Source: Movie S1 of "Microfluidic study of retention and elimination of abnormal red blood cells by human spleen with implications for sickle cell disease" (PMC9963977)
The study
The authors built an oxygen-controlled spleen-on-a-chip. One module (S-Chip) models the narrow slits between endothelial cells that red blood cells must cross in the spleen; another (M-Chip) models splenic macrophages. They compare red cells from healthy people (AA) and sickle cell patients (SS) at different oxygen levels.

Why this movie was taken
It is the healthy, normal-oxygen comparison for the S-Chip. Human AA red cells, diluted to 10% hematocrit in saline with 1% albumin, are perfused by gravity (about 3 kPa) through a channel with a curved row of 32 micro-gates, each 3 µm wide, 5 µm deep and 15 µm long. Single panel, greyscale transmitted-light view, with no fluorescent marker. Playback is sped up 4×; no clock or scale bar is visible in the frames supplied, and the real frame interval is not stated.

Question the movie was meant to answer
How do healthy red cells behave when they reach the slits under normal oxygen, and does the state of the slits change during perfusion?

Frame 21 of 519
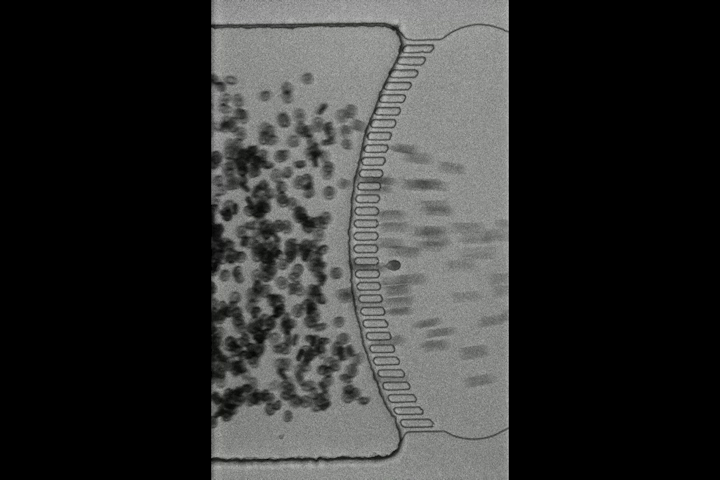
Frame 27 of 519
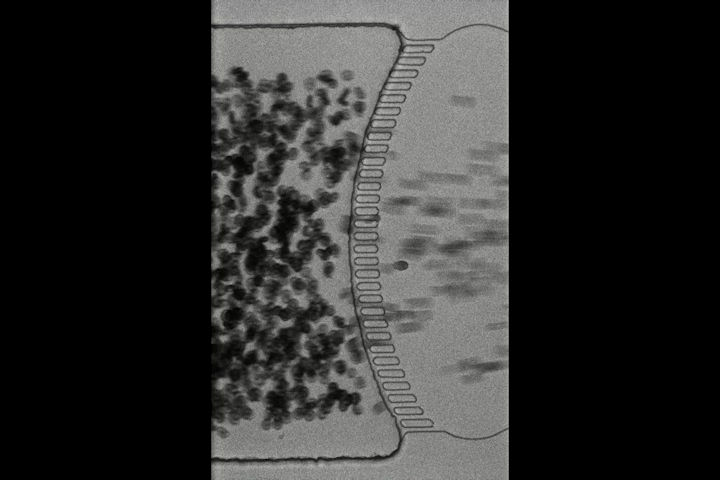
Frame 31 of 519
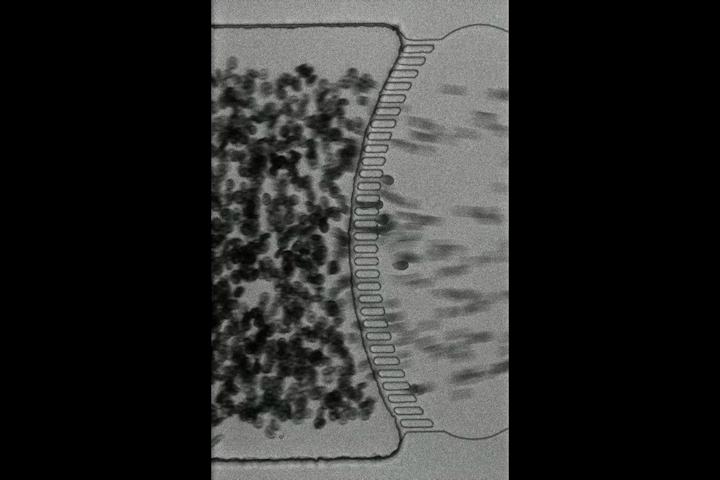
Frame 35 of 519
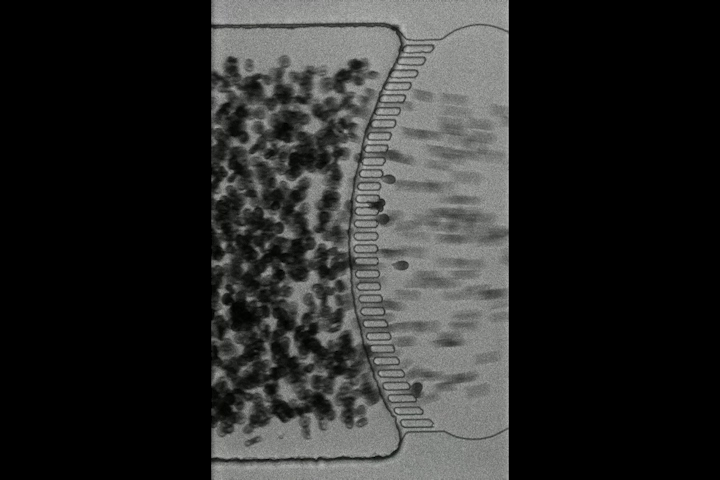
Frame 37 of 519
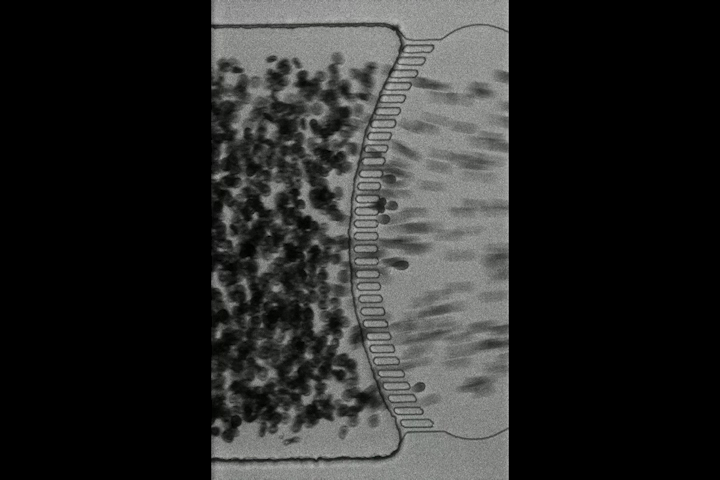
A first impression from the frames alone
Exit captures come early and entrance closures come late: two retention processes with opposite time courses. Seen: nearly all lasting exit-side holds form between about frames 21 and 121, when the suspension is still relatively sparse. Few are added later although far more cells are passing (the tailed cell near frame 253 is the main exception). Slits that stop passing cells go the other way: none at frame 71, five at the end. The chance of exit capture per passing cell must therefore fall steeply. Inference: a few adhesive sites become occupied or passivated by albumin, or the first cells to arrive are an unusually sticky or old subset. Entrance closure looks more like a rare-particle process that scales with cumulative throughput.

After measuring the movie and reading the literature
Only the first cells stick past slits
In one movie of an artificial spleen, ten of the eleven healthy red cells that ended up stuck just beyond the slits got there during about the first eighth of the cell traffic, whereas slit blockage went on through the movie and often reversed.

What cannot be shown comes first. There is one healthy-cell movie, so repeatability is untested, and the cause of the pattern is untested too: it needs a chip pre-soaked in albumin and a fresh batch put through a used chip.

What is seen is clear. Healthy red cells flow through 32 narrow slits. Some pass and then stay stuck just beyond. Of 11 cells held at the end, 10 had arrived by frame 112 and eight by frame 45. A cruder fixed-spot measure, which dates creeping cells late, gives eight of 11 by frame 112. The last cell caught on debris. Only about one eighth of the traffic had passed by frame 112, so a constant chance per passage is excluded here (nominal p about 1e-8). Dense streaks do not hide dark, still cells: at least 99% of pasted-in cells were recovered. Faint or creeping cells, and very brief holds, were not tested.

The contrast with blockage is real but overstated. The gate-by-gate record has six long closures, starting at about 91, 121, 239, 266, 309 and 467; one reopened, and about ten shorter ones also did. Two of the six began by frame 121. They fit a constant chance per passing cell (p=0.54), but six events make a weak test. So sticking fades, while blockage may simply keep pace with traffic. Three of the five gates closed at the end had earlier caught cells (p about 0.06, by hand).

Why does sticking fade? Tails pointing to the slit and slow creep suggest tethered adhesion, known for red cells on glass (reviewed in PMC8228733). Albumin arriving with the cells, unusual first cells, or a few sticky spots could each explain the early bias. One comparison favours a clock shared by the chip: eight captures against none within each gate's first 150 passages. Shorter cut-offs do not support it, a longer one has a later capture, and the late-reached gates are mostly outer ones. It is a hint only.

The sickle-cell movie S2 rises and then loses held cells, so it is not a clean repeat.

The source text and Fig. 2 count open slits and model a constant unpassable fraction; they do not describe cells stuck beyond the slits. SI Figs S1 and S3 were read only as captions.

The likely answer is an ordinary start-up surface effect, of modest interest because it could enter early slit counts.

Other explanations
1. Sticky or stiff leading cells (about 25%). For: four held cells (about 31, 44, 76, 110) were first slow in the slit. Against: nothing visible marks these cells independently; not separable here from a bare surface.
2. Filling of a few sticky spots at particular gates (about 20%). For: captures used only about 7 of 32 gates, and at short own-gate counts the clock test does not exclude it. Against: gates 13, 19 and 28 each caught two cells, so one cell does not use up a gate.
3. Crowding prevents late captures from lasting (about 10%). For: denser streams later; brief holds could not be measured (the 4-frame search gave 150 mostly noisy hits). Against: cells already held stay through heavy traffic.
4. Late dark, still holds hidden by streaks (<5%): not supported by injection; faint or creeping ones were not tested.
5. Constant capture per passage (<1%): excluded in this movie.
6. Shared gate defects behind capture and closure (open). 3 of 5 gates closed at the end (9, 19, 28) had earlier captures; hand-computed hypergeometric p about 0.06.

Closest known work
Nearest opened: PMC8228733, a review of red cell tethering that cites Hochmuth's glass-adhered cells forming tethers in flow and MacDonald's spleen cell adhered, not blocked, at a slit. Same: attached cells drawn out by flow; adhesion distinct from blockage. What is left as new: an early-only time course counted per passage at slit exits, in one movie. PMC8585870 (opened): slit-mimicking chip; the passages returned show no exit-capture kinetics. PMC9963977 (source, opened): constant-fraction blocking only. Not opened, seen only as title and opening: PMC5890277 (clogging in model membranes) and PMC5849213 (PEG against blood-cell adhesion to glass). Protein coating reducing cell adhesion to glass or PDMS is established knowledge.

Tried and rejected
Constant rate per passage or per frame: rejected for this movie. Hidden late dark holds: not supported. The frame-251 cell as a surface capture: reassigned to debris. 'Closures come late' as a rising hazard: not required by the data. Chip-wide clock: tried at five cut-offs, support depends on the cut-off. Loose-threshold blob counting gave many false streak blobs. The 4-frame hold search was noise and the 10-frame scan missed known cells. A check returned no output and was redone as a check. Repeated and blended frames occur about every five frames, so onsets are good to a few frames. Fading of the gate-19 exit cell was not pursued.

